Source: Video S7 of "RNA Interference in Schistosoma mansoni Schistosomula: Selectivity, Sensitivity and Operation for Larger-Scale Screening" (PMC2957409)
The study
The authors work out practical conditions for RNA interference in schistosomula, the young stage of the parasitic blood fluke Schistosoma mansoni. They make schistosomula by mechanically shearing the tails off infective larvae (cercariae) and culture the remaining heads.

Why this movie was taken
It is one of seven recordings, one per culture medium, made before any RNAi. No dsRNA was added. Here 200-300 freshly transformed schistosomula per well (96-well plate) were kept in 200 µl Schneider's Drosophila Medium with 5% serum (FBS), penicillin and streptomycin at 37°C and 5% CO2, and filmed on day 7. It is a single-panel, unstained transmitted-light time-lapse from an inverted microscope (10x); there is no fluorescent marker, so brightness only shows how translucent each parasite is. The file has 265 frames; the frame interval is not stated, and no clock or scale bar is seen in the first and last frames.

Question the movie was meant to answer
What are the shape, translucency and motility of the schistosomula after a week in this medium?

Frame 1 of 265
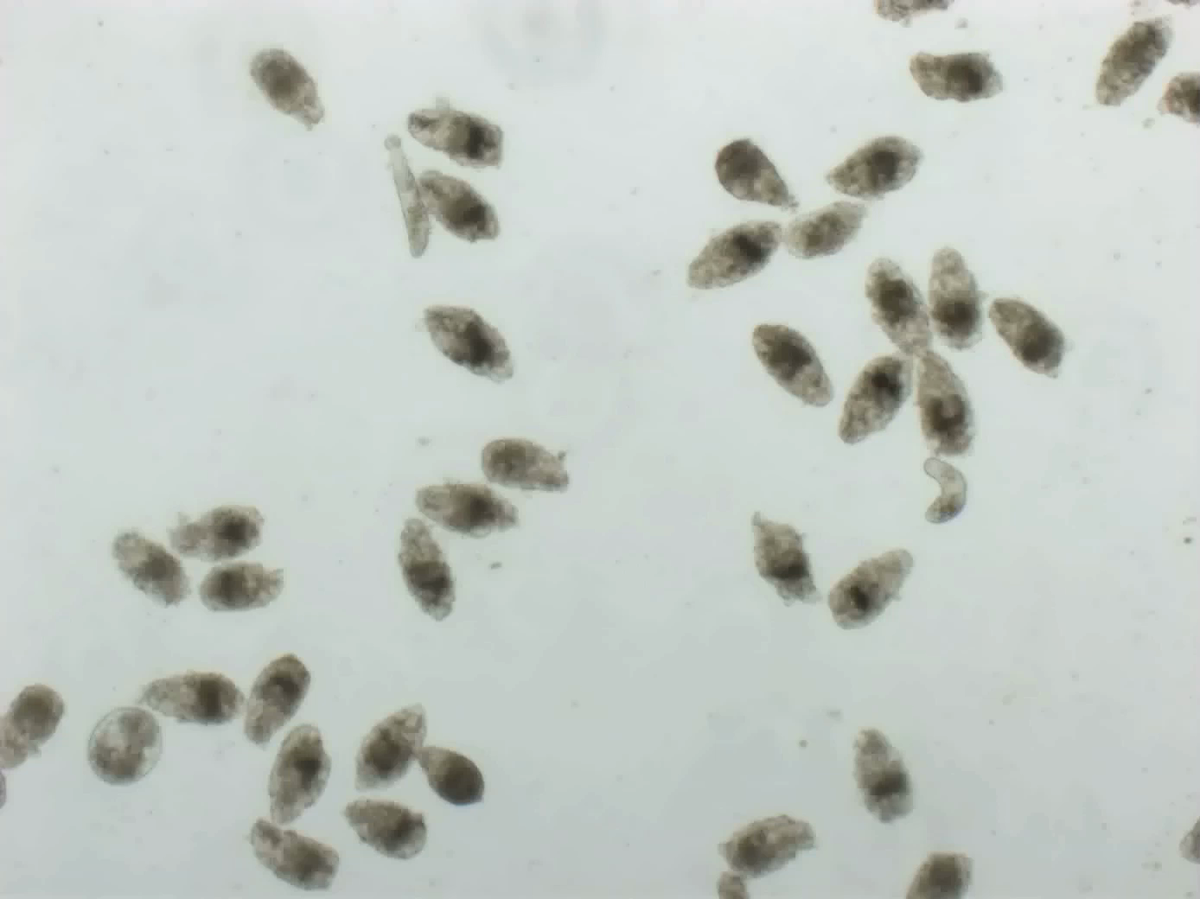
Each body here is a schistosomulum, a larval blood fluke that has lost its tail and is meant to convert from a free-swimming cercaria into a parasite living in its host. In a healthy larva, circular and longitudinal muscles under the syncytial tegument, driven by the nervous system, alternately lengthen and shorten the body, while the new double outer membrane and the tegument's transporters maintain volume and take up nutrients. Translucency and movement therefore serve as simple readouts of viability, and the movie asks how well Schneider's medium has preserved them after a week. With no dsRNA added, any damage cannot be blamed on gene silencing.

Most larvae already look badly compromised: they are short, plump, opaque and granular, with ragged surfaces that suggest tegument breakdown. Their darkest patch, in the mid-body or toward one end, is probably condensed internal tissue or gland and gut remnants; it is unlikely to be digested blood, since no red cells are listed in the medium. Only two clearly translucent, smooth larvae stand out, one slender with a knob-like tip and one curved, the shapes expected of working body-wall muscle. A rounded body with a clear rim may be a swollen larva that has lost osmotic control. Whether any of them move, a single frame cannot say.

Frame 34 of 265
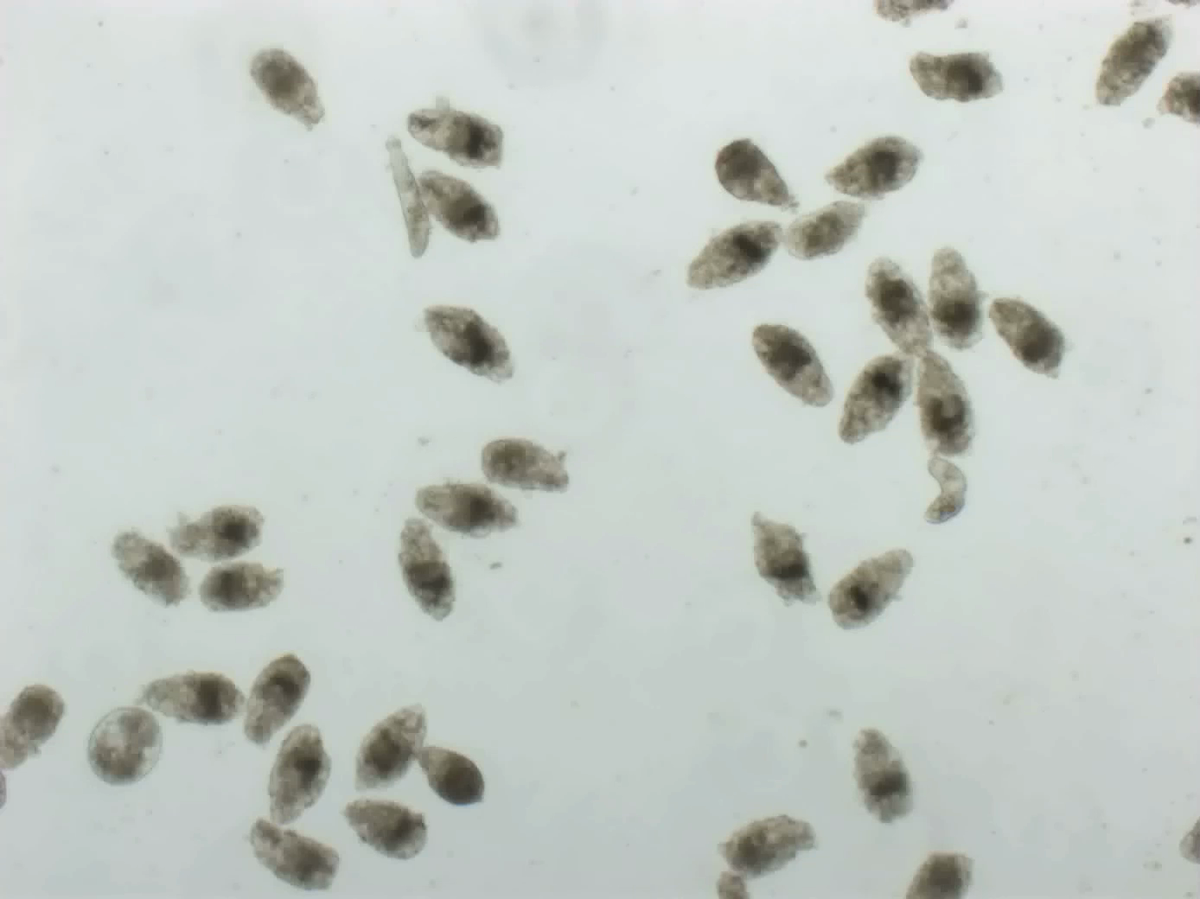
The two translucent larvae show the only clear muscle activity, which supports reading their clear, smooth bodies as living tissue. The curved larva reshapes its end nearest the opaque cluster: the rounded tip narrows and stretches toward the neighbour above, while the opposite end stays in place. This is probably circular muscle squeezing that part of the body longer, with uneven longitudinal tension keeping the bend. The larva does not travel, so this is local probing rather than crawling. The slender larva changes less: its knob-like tip becomes slightly less distinct, probably a small contraction at that end.

The opaque larvae keep their shapes, and the round, rimmed body does not change either. The larva above the curved one tilts by less than 1° as the tip presses up to it, as a body would if pushed. The palest of a group of four granular larvae also tilts by about 1°, which is too little to call a contraction. Passive drift in the medium would have carried neighbours along too, so it is a poor explanation for the curved larva's bending. The stillness of nearly all the granular larvae fits death or paralysis, but without a known frame interval, very slow or infrequent contractions cannot be ruled out.

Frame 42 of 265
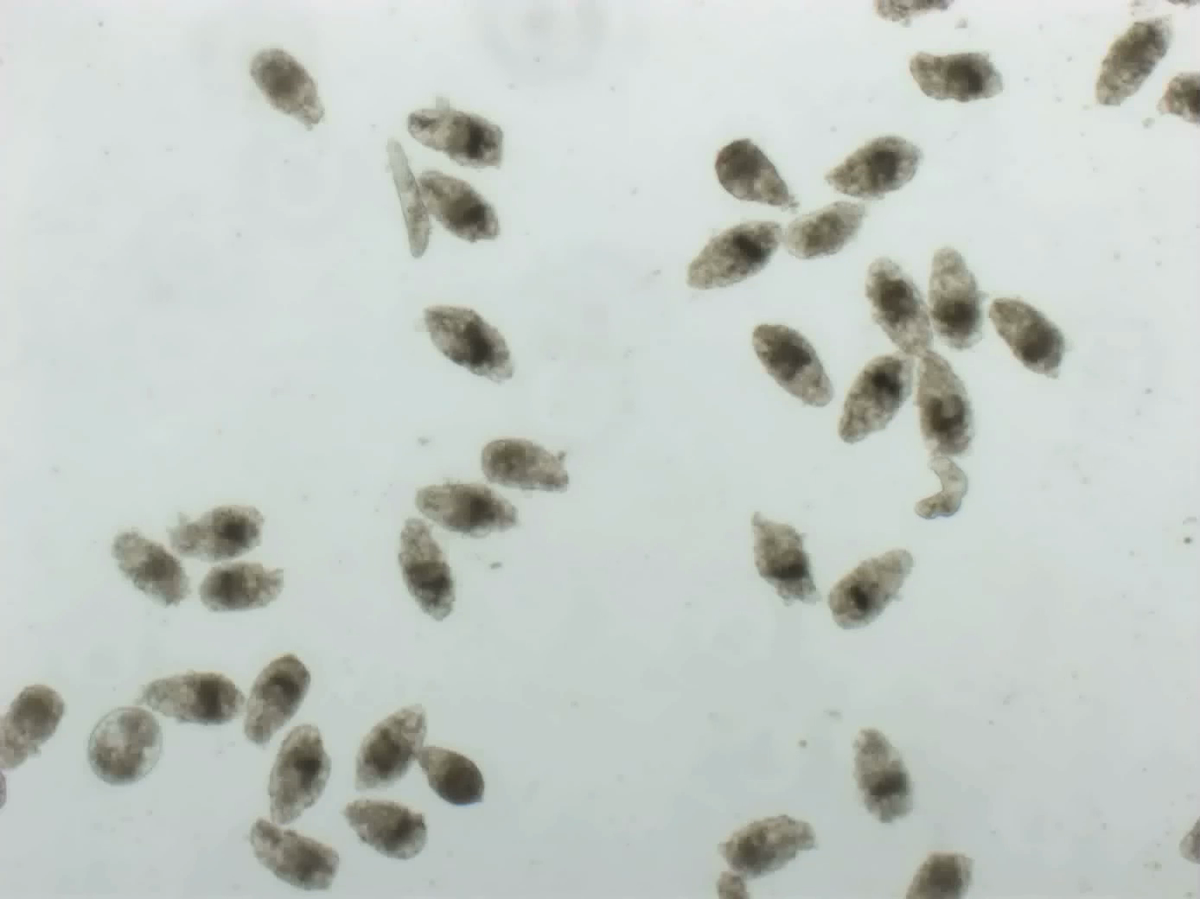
The curved larva now works its other end, so contractile control extends along the body and is not limited to the end it moved earlier. The end away from the opaque cluster swings sideways and stretches into a short, blunt lobe, building up gradually over the interval, while the end touching its neighbour stays nearly in place and the bend deepens. Longitudinal muscle shortening on the inner side of the bend, with circular muscle squeezing the free end outward, would probably produce this. Moving the two ends at different times suggests that the nervous system still drives local contractions, though they do not yet add up to crawling.

The slender larva loses its knob-like tip, which smooths into a plain taper, consistent with relaxation or elongation of that end while the rest of the body holds its position.

The granular larvae keep their shapes, and the round, rimmed one does not change. The neighbour in contact with the curved larva tilts by only about half a degree more. Opacity and lack of movement therefore still go together, but over a short interval.

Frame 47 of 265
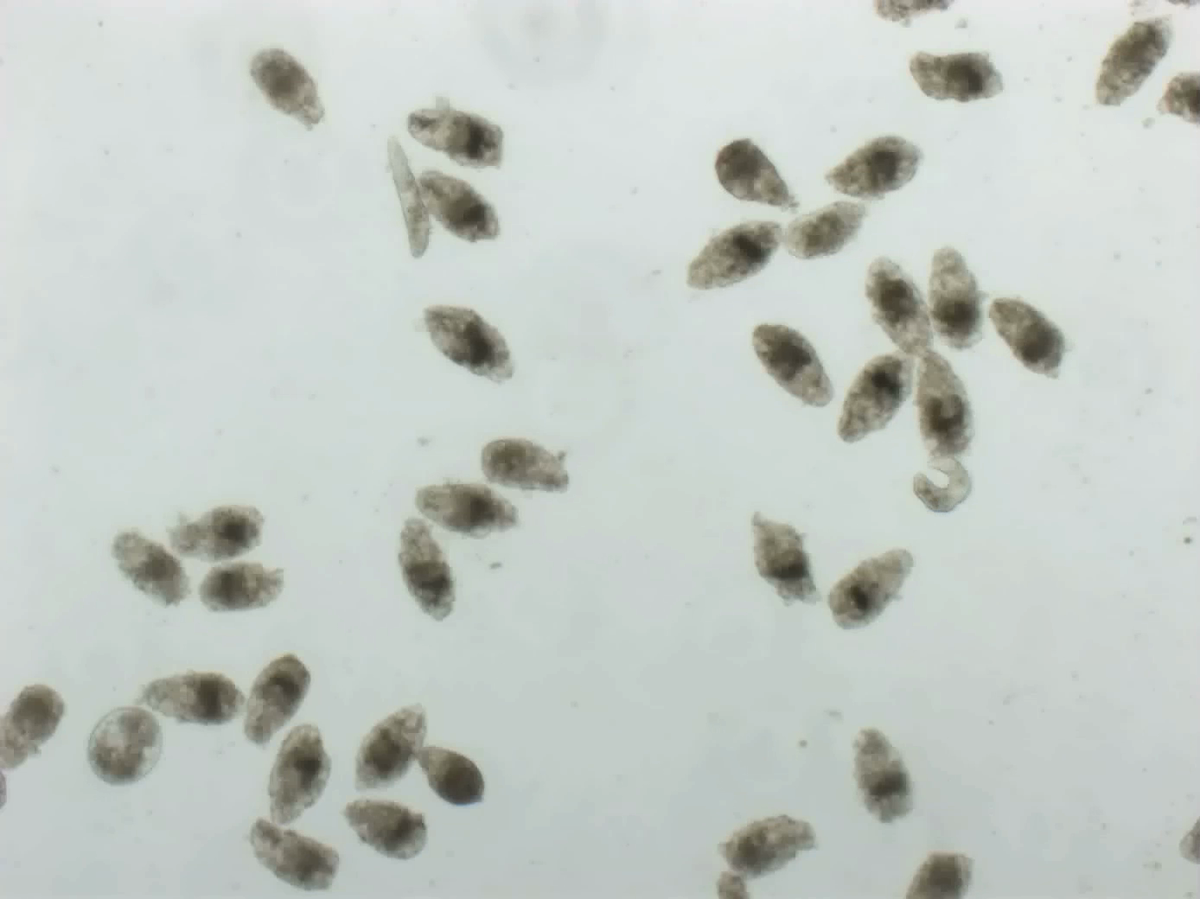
The curved larva now curls its body into a tight C, so contraction that had been confined to one end or the other spreads through the whole bend. The free end moves little in the first frame, then swings round and up towards the end touching the opaque neighbour, with the largest step midway through the interval. The blunt lobe is drawn into a smooth hook around a small gap. Longitudinal fibres along the inner side are probably shortening together while those on the outer side relax and lengthen. One-sided shortening explains this better than circular squeezing, which would mainly make the body longer and thinner. Such coordination suggests working nerve and muscle, although the larva bends in place without making headway.

The curl also tugs on the dead weight beside it. The neighbour in contact tilts by about another 1°, and a second granular larva in the cluster shifts by less than 1% of its length. Both keep their shapes, so they are probably moved passively, and the contact between the curved larva and its neighbour does transmit force.

The slender larva holds its position with little change, so its activity is weak or intermittent. The round, rimmed larva and the granular larvae outside the cluster stay still.

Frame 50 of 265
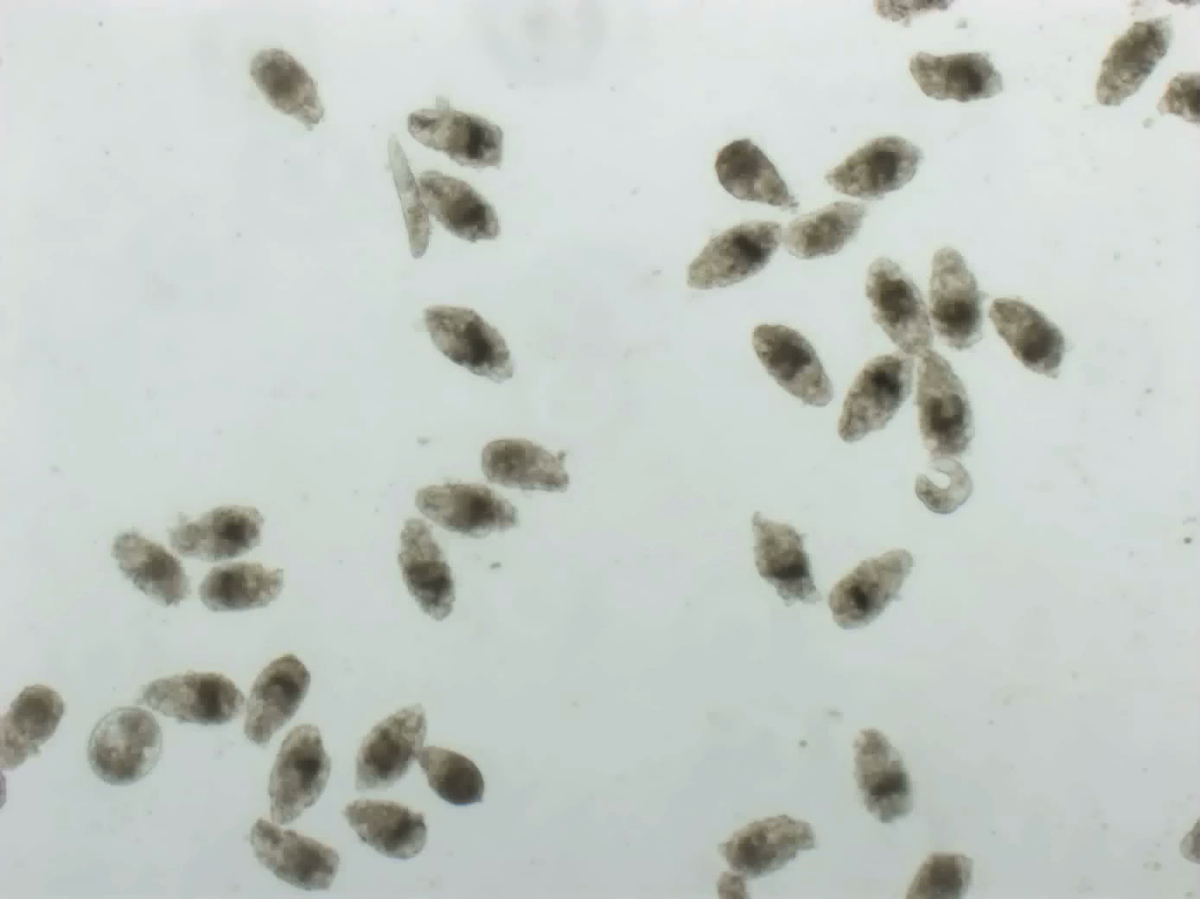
The curved larva holds its tight C instead of springing straight again, so the longitudinal muscles along the inner side of the bend are probably still under tension. Only its free end adjusts. That arm draws back slightly and becomes blunter in small steps, leaving a somewhat wider opening on that side, while the rest of the curve and the end touching the opaque neighbour stay put. Local shortening of the free end would explain this, as would a slight easing of the bend, and the change is too small to tell them apart. Either way, the large swing has given way to fine adjustment, and the larva still gains no ground.

The slender larva shows no clear movement, and the granular larvae and the round, rimmed one remain still. This interval is short, so their stillness adds little to the earlier evidence for death or paralysis.

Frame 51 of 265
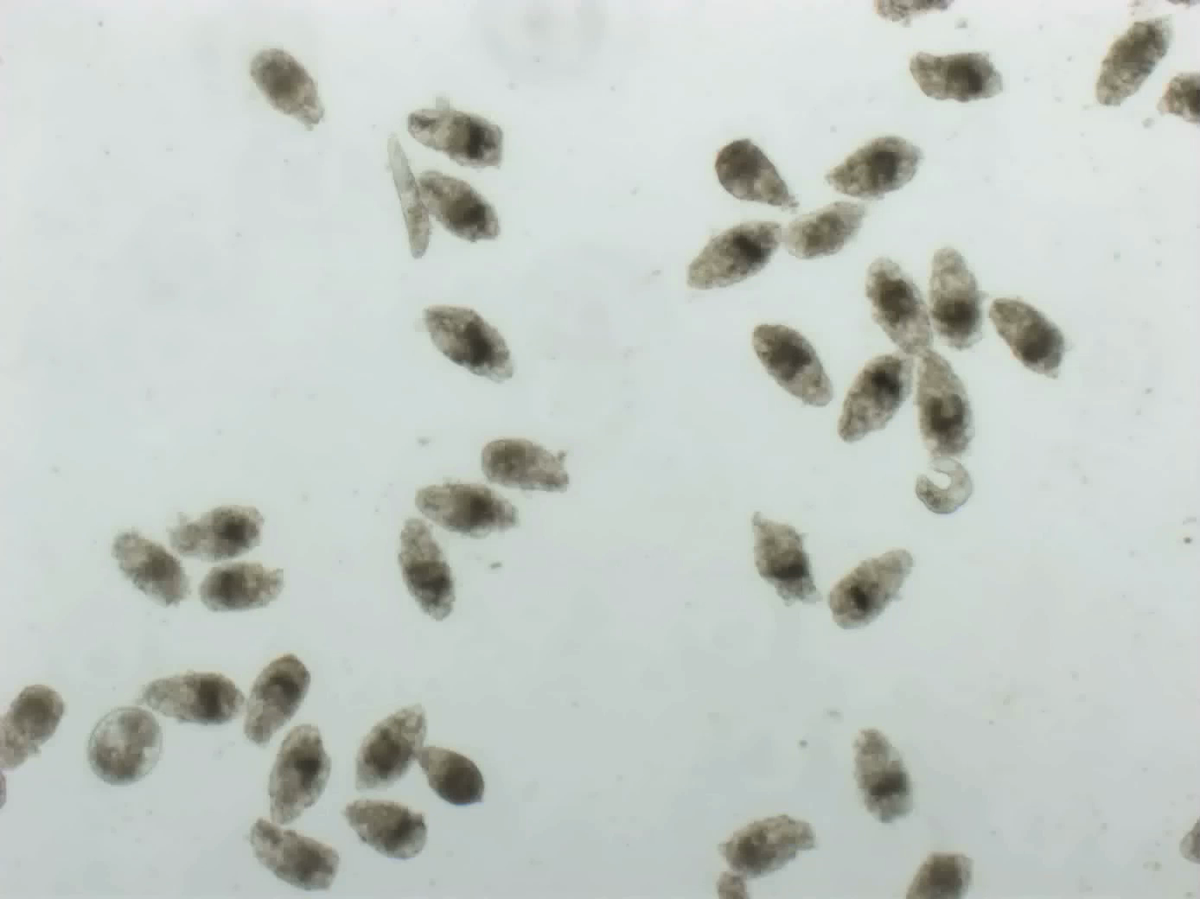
No larva visibly changes its behaviour over this single-frame step. The curved larva keeps its tight C against the opaque neighbour, with any difference at its free end too small to count as a new contraction. Its body-wall muscles are therefore probably holding the bend for now, though one frame may simply be too short to reveal a slow release.

The slender larva also holds its shape. The granular larvae keep the same ragged outlines and dark internal patches, and the round, rimmed body neither swells further nor collapses. So brief a pause adds almost nothing to the case for death or paralysis, which rests on their stillness across the longer intervals.

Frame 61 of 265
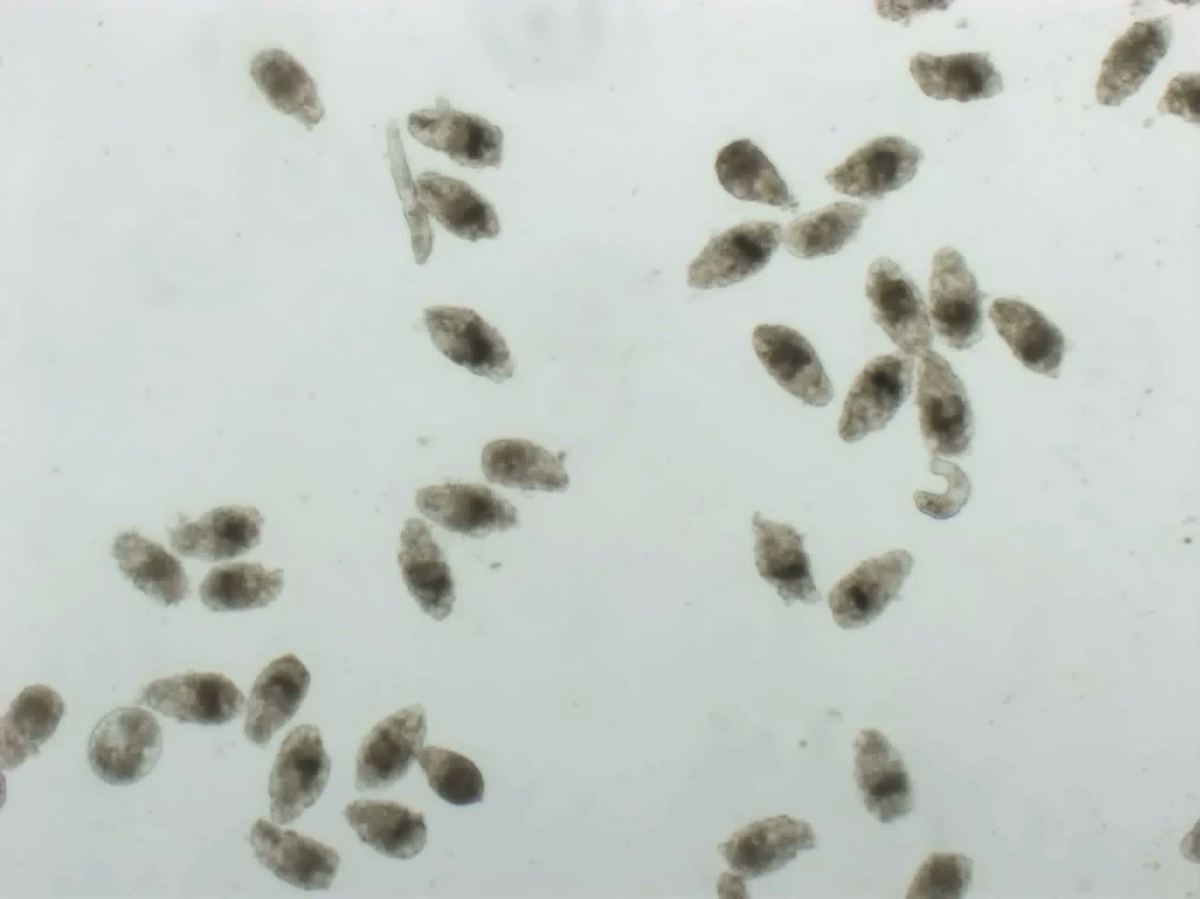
Both translucent larvae are now extending. The slender larva lengthens by about a seventh, mostly by pushing its narrow tip outward, with a smaller advance of the opposite end. The pointed tip becomes a narrow, blunt extension, and a slight waist appears where the body lies against its lower opaque neighbour. Circular muscle is probably squeezing the fluid-filled tissues lengthwise while the longitudinal fibres relax. Stretching in both directions cannot be drift, and it shows that this larva's earlier stillness was a pause between contractions. Neither end visibly grips, so the stretch does not become crawling. The lower neighbour tilts by about 2° as the slender larva stretches beside it but keeps its shape, so it is probably being pushed.

The curved larva gradually opens its C: its free end swings away from the end touching the opaque neighbour, and the gap widens. Inner longitudinal fibres are probably releasing the tension they held, perhaps helped by circular squeezing. The neighbour it had tugged starts to tilt back.

The other granular larvae and the round, rimmed one do not move, so self-driven movement is still seen only in the two clear, smooth bodies.

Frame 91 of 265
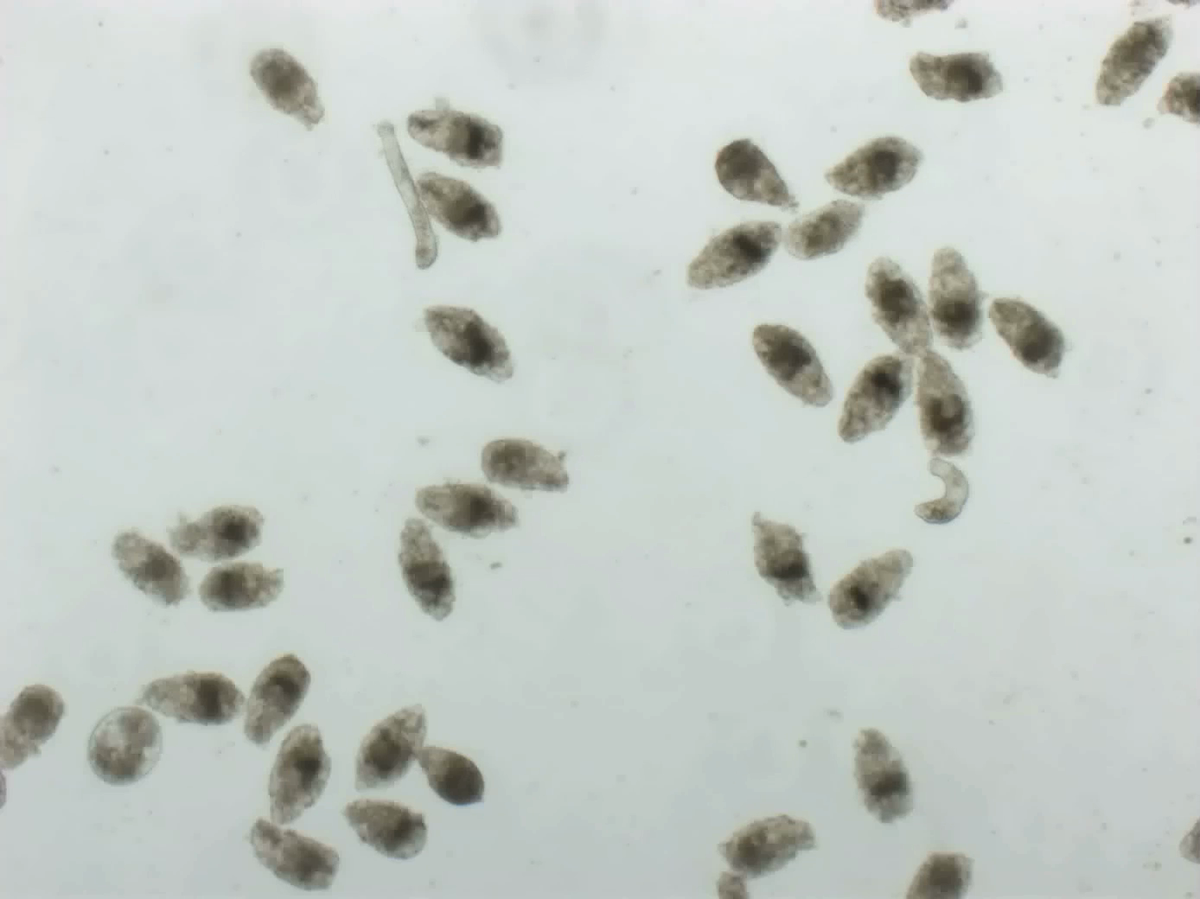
The slender larva completes its stretch and then throws its body sideways hard enough to move a larva beside it. It lengthens a little further and regains its terminal knob, and then, over about six frames, shoves its lower opaque neighbour aside by roughly 3% of that body's length. The neighbour drifts back more slowly without changing shape, as a passive body would. The narrow tip swings away from the opaque larvae, the waist evens out, and dark contents that lay near the waist gather into a ball close to the blunt far end. Circular squeezing that travels along the body would probably move them this way. The knob's return suggests a reversible muscle state of the tip, though it could also be the oral (head) end coming into profile.

The curved larva keeps uncurling slowly: its free end drops away from the end by the opaque neighbour, turning the C into a more open hook. This fits further release of the inner longitudinal fibres. Its end at the neighbour does not shift, so it still does not crawl.

Late in the interval, in the separate group of four granular larvae, the palest one tilts by almost 4° and the neighbour it meets rocks about 2° the other way. No translucent larva is near enough to push them, so one of the pair is probably contracting weakly. The remaining granular larvae and the round, rimmed body show no contraction.

